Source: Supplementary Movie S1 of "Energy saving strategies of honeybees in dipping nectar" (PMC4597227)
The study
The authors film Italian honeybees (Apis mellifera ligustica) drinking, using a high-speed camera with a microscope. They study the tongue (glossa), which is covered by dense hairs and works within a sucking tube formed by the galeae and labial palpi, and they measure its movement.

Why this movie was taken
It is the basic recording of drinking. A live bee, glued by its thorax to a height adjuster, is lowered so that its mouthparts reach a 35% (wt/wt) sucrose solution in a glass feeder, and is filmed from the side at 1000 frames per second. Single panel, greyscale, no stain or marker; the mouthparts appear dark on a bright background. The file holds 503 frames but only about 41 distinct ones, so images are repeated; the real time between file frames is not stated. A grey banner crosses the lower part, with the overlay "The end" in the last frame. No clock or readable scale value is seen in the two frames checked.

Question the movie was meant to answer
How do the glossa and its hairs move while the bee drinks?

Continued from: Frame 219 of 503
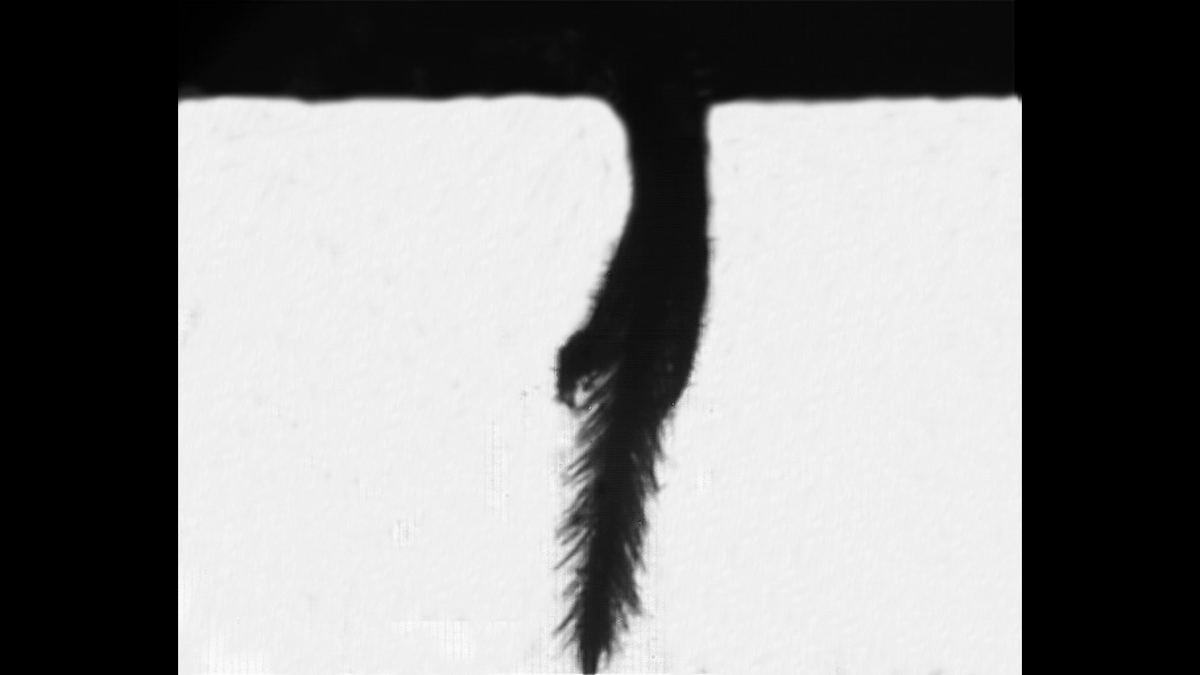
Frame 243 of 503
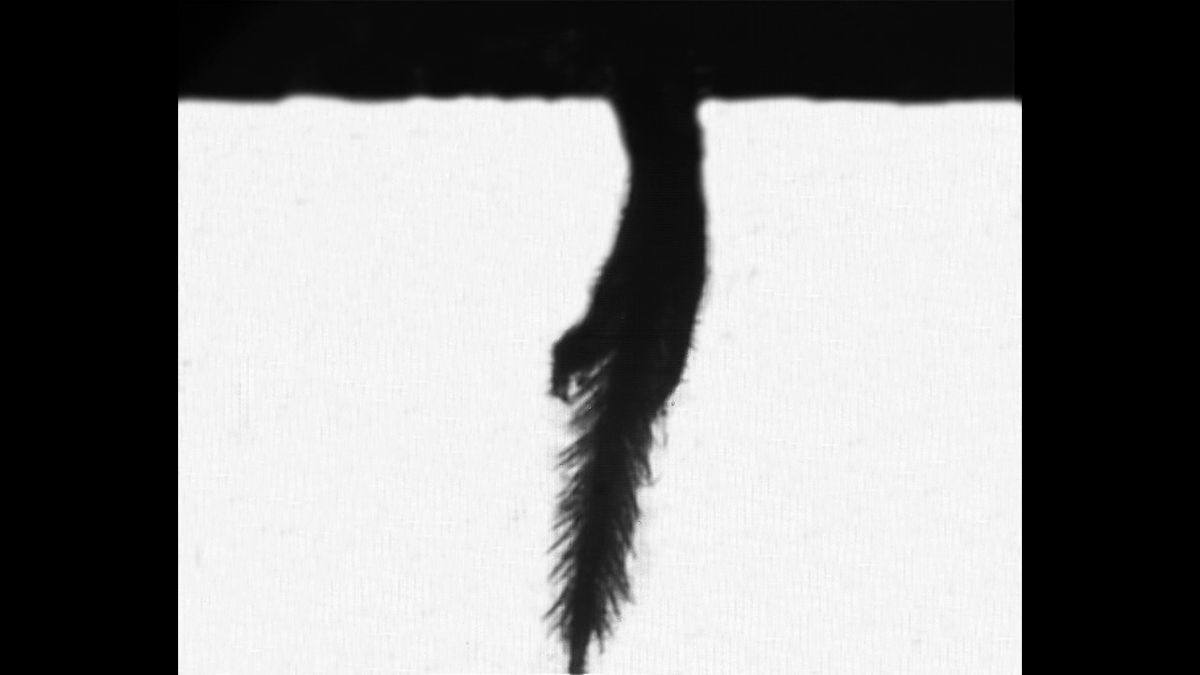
The bee is slowly drawing its loaded glossa inward with the brush still open. Matched tufts along the middle and far exposed stretch have risen at least twice as far as the tip of the free blade, so the tongue has slid relative to its sheath as well as moving with it. More of a narrow, nearly hairless stretch beyond the far tufts has also come into view, as withdrawal would produce. Another small shift in the same direction makes a simple hold unlikely, although twisting could still contribute.

The hairs keep their slant on both flanks, and the brush stays about as wide as when it last opened. Liquid flowing past should press the hairs flat, so their posture favours support from stretched tongue segments, though slow movement keeps that drag small. The sheath also drifts slightly toward the free blade, but its mouth stays open there, so withdrawal has begun before the tube seals around the brush.

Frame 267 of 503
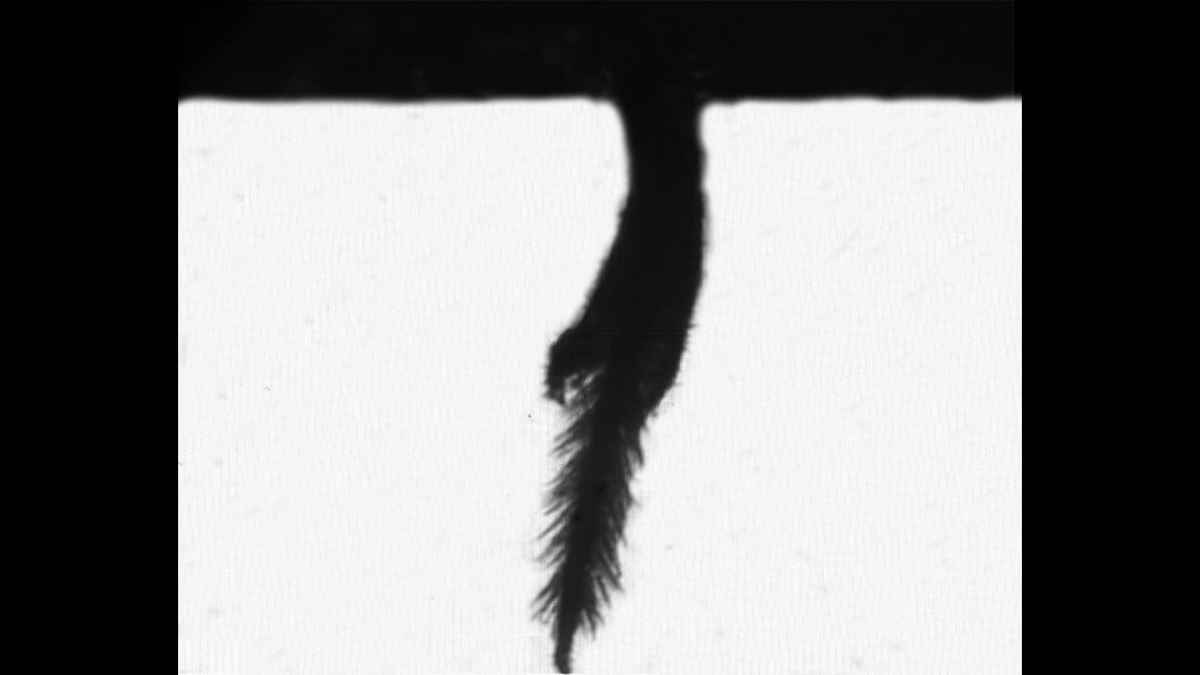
The bee is drawing its brush-like glossa into the sucking tube, and with the sheath now nearly still the inward slide stands out clearly. Matched tufts on both flanks have risen by similar amounts while the free blade's tip has dipped slightly. The tongue is therefore sliding inward relative to its sheath rather than being carried up by the proboscis. The narrow stretch beyond the far tufts has also lengthened in view, and its end may be the flabellum just arriving.

The hairs stay raised during this inward slide, and those farthest out splay at least as widely as before. Liquid passing tip-pointing hairs should press them flat, so this favours support from within the tongue, probably stretched segments, although drag is small if withdrawal is slow. The splay would keep sucrose trapped on its way to the tube. Sheath and tongue also tilt toward the free blade, whose gap remains open, so no tight seal has formed there yet.

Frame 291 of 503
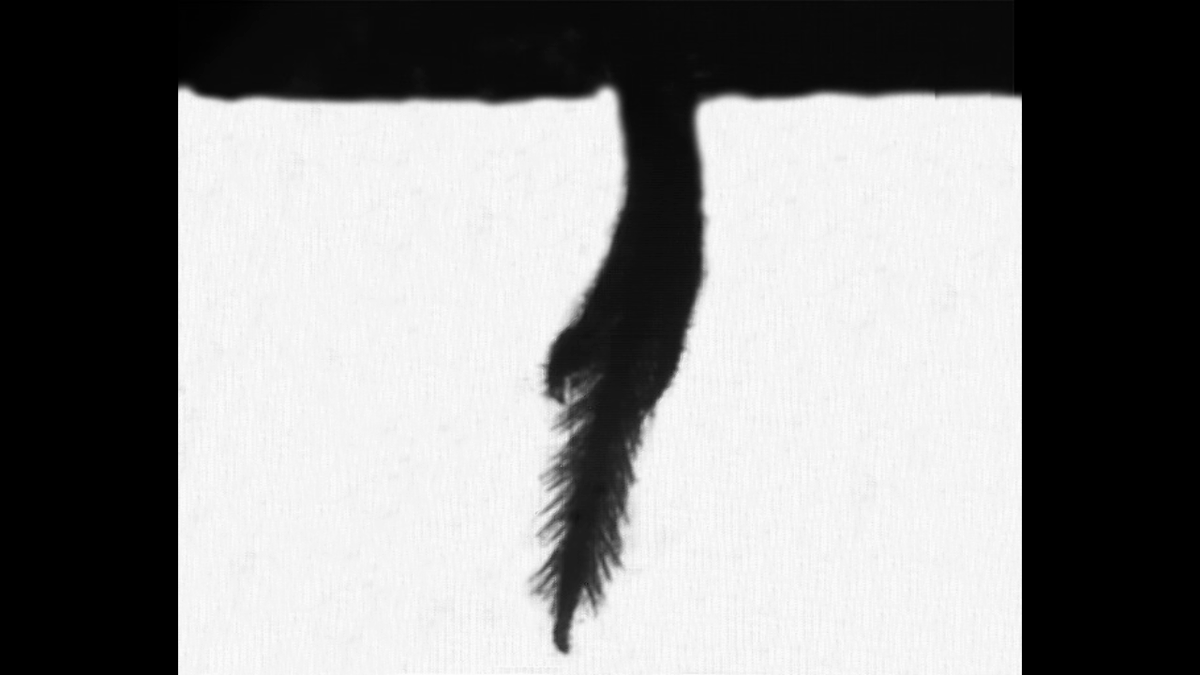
The bee is clearly retracting its glossa, because the tongue tip, out of view since early in the outward stroke, has come up into sight. The tip ends as a narrow, rounded lobe beyond the last tufts, most likely the flabellum, which supports the earlier guess. Hair tufts on both flanks have also risen, while the tips of the sheath blades stay at nearly the same depth. The glossa is therefore sliding into the tube, probably pulled by retractor muscles at the proboscis base.

The brush travels inward still open, with hairs on both flanks slanting toward the tip and little sign of flattening. Inward motion should press such hairs down, and this is the largest inward slide so far, so the case for support from within the tongue, probably stretched segments, is stronger. Raised hairs would carry trapped sucrose into the tube. The gap beside the free blade remains, so loading proceeds without a visible seal there.

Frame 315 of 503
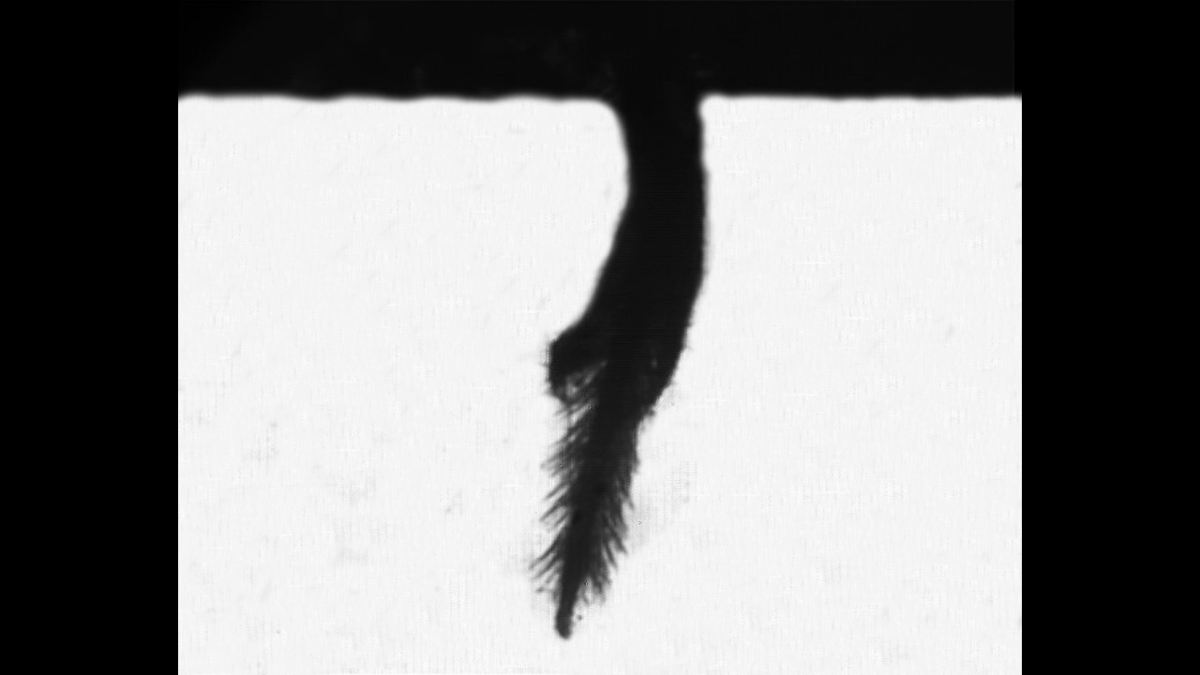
The bee is still drawing its glossa into the tube, and the raised brush is now passing the tube mouth. The flabellum and the far tufts have risen together, clearly more than the tips of the galeae and palps, so the tongue is still sliding inward. The exposed length has shortened only modestly, and repeated images leave the true speed unknown.

Hairs beside the free blade now cross more of the gap between blade and shaft, some reaching behind its tip, while the tufts farther out keep their slant and spread on both flanks. The bee has therefore not folded its brush before bringing it in, which would keep sucrose trapped until the tube surrounds it. Some of the fine lines in the gap may be the free blade's own bristles.

The blade's outline is slightly more angular, but its tip has not moved away from the shaft, so nothing shows the entering hairs forcing it aside. The mouth remains open there.

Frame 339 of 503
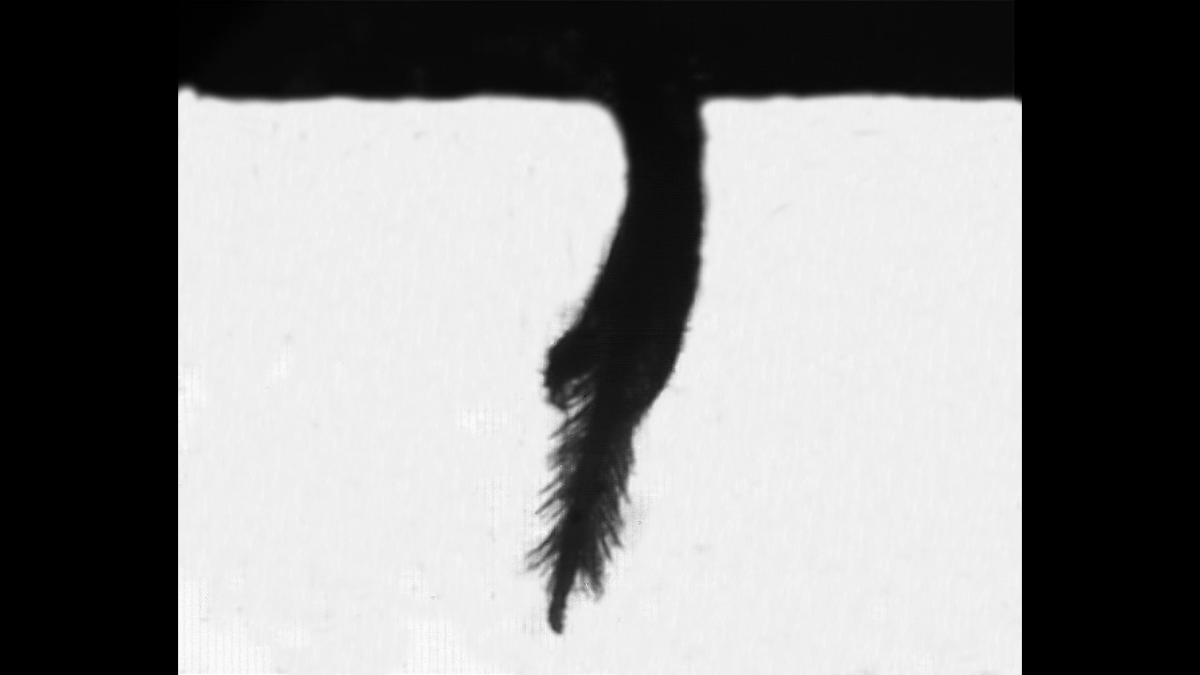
The bee keeps feeding its open brush into the tube, but only slightly in this interval, and the free blade may be helping to enclose it. The flabellum and matched tufts have risen only a little, while the tip of that blade has moved down over the hairs by a similar amount and the bristled blade on the other side has hardly moved. The exposed length therefore shortens a little from both ends: retractor muscles probably pull the glossa inward while one part of the sheath moves over it. Some of the blade's descent could be bending, since the whole proboscis also leans slightly further to that side.

The far tufts stay splayed and the hairs crossing the gap remain separate, so the tongue has not collapsed its brush on entry. The free blade still stands away from the shaft, with its tip turned down rather than spread wider. Whether suction has begun cannot be seen in silhouette.

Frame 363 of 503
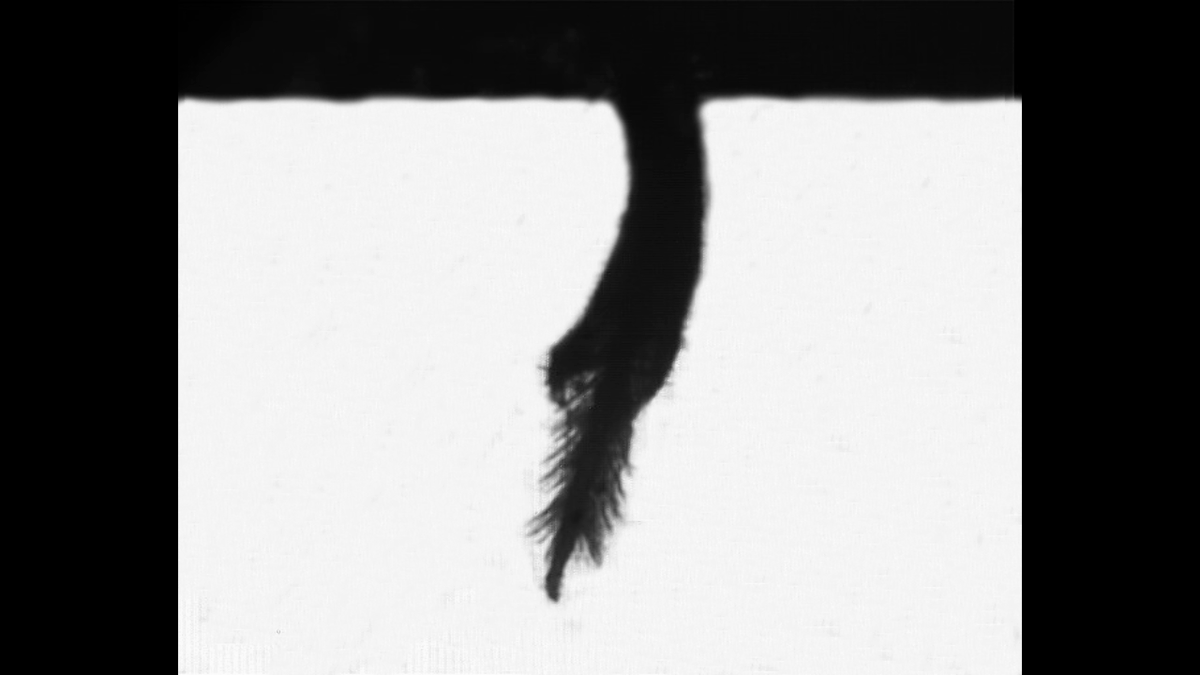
The bee is now pulling its brush into the tube mainly by moving the glossa itself, probably with retractor muscles at the proboscis base. The flabellum and the last tufts on both flanks have risen by similar amounts, while the tips of the galeae and palps have hardly moved. The free blade's earlier descent has therefore not continued, so it was a small, brief contribution at most. The tongue slid several times farther in this interval than in the last, but repeated images do not allow a true acceleration to be inferred.

The hairs stay open through this larger inward slide. The far tufts keep nearly the same slant and spread, which strengthens the case that the tongue supports them against flow that should press them flat. Beside the free blade, the gap holds fewer separate lines, as if some hairs have passed inside, though overlap could hide them. The mouth there has not sealed, so the bee is still loading an open brush.

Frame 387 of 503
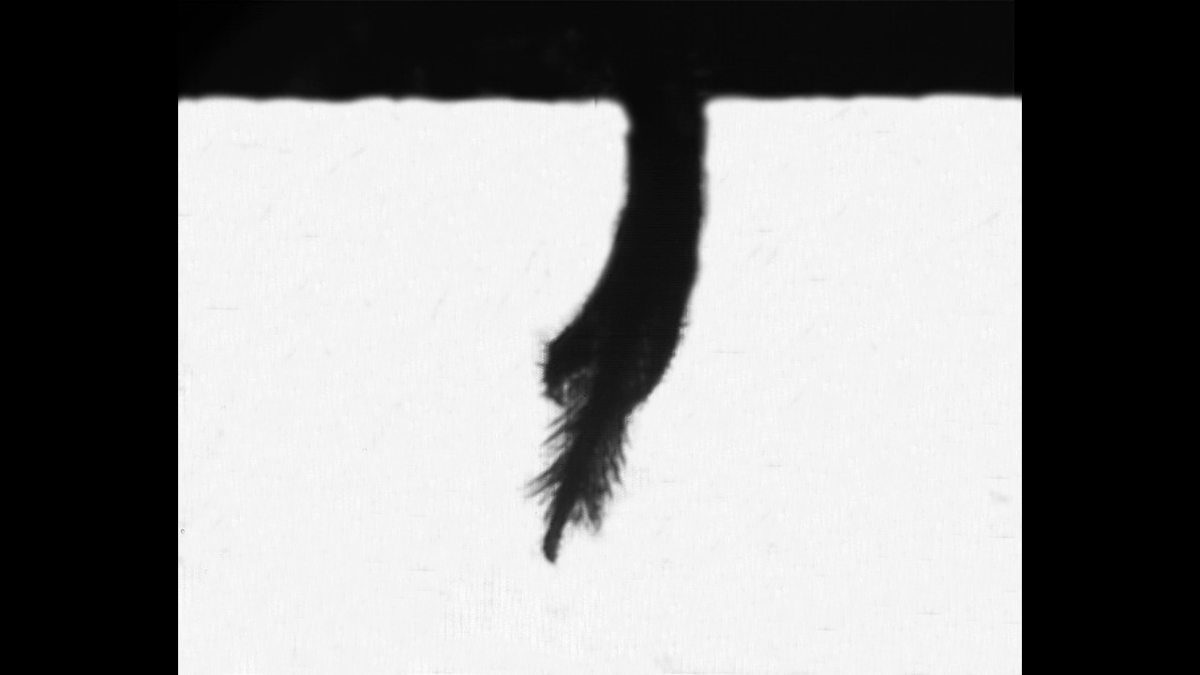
The bee continues the same retraction, sliding its glossa inward through a nearly stationary tube mouth. The flabellum and the last tufts on both flanks have risen together by similar amounts, while the galeae and palps keep almost the same reach. The stretch beyond the free blade is about a fifth shorter. The tongue itself is therefore doing the work again, probably through retractor muscles, with no further descent of the sheath.

Fewer hair rows now remain outside between the blade tip and the farthest tuft, which supports the idea that hairs pass inside rather than being hidden by overlap. The remaining tufts keep their slant and spread, even close to the mouth, so the bee still brings in an open brush and probably the sucrose held in it. This steady posture against inward flow again favours support from within the tongue. The gap beside the free blade stays open, and whether hairs fold once inside cannot be seen in silhouette.

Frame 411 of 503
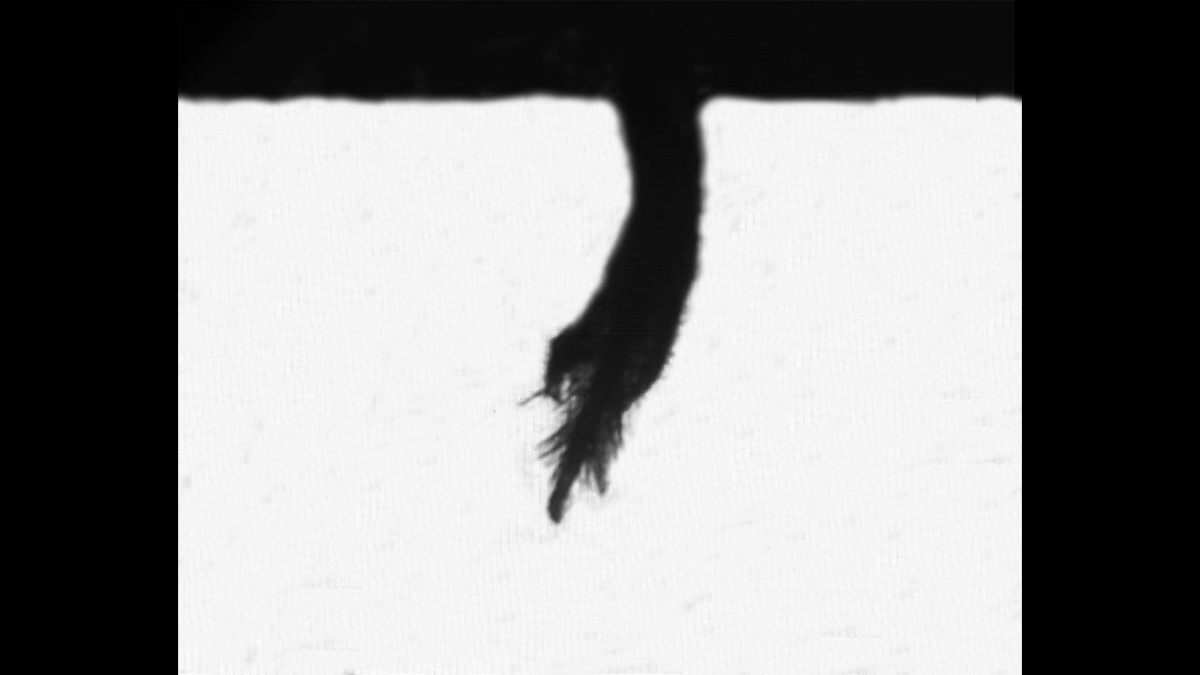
The bee keeps sliding its glossa into the tube and now has only the tongue's end outside. The flabellum and last tufts have risen together, while the tips of the galeae and palps have moved only slightly. The stretch beyond the free blade is therefore nearly a quarter shorter, again mostly through movement of the tongue itself.

The brush is still open, but the remaining tufts on both flanks lie a little closer to the shaft, and those opposite the free blade form a tighter bundle. This is the first hint that hairs may be folding as they near the mouth, from inward drag, confinement or relaxing tongue segments; clumping or twisting could look similar. It slightly qualifies the earlier picture of an unchanged posture.

A thin spike now projects outward from the free blade's tip. The same blade carried a similar spike at the same place when the tongue was retracted at the start, so it is probably a bristle or end segment of the mouthpart rather than a glossal hair. The gap beside the blade remains open, so no seal has formed there.

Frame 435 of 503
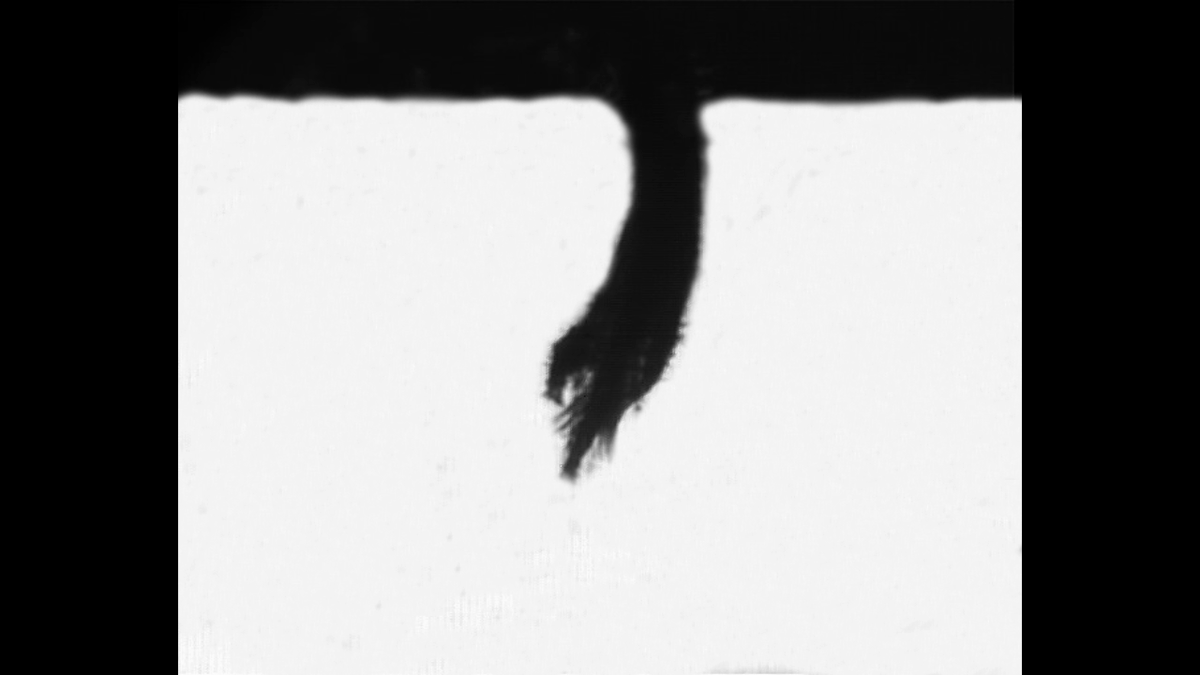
The bee has nearly finished this retraction, leaving only a short end of the glossa outside the tube. The stretch beyond the free blade is more than a third shorter, while the tips of the galeae and palps keep almost the same depth, so the tongue itself is still sliding inward, probably through retractor muscles.

The last hairs opposite the free blade now form a narrow bundle closer to the shaft, strengthening the hint of folding near the mouth. Beside the free blade, however, hairs still cross the gap separately, so any folding is uneven. Confinement by the sheath could explain that as well as relaxing segments. The tongue tip looks blunter and more ragged, perhaps because the flabellum has turned or short hairs now overlap it.

The spike at the blade's tip is no longer outstretched and only a stub shows at its base, so a mouthpart bristle or end segment has probably turned or folded away. The mouth remains open there, so the bee completes most of its loading without a visible seal.

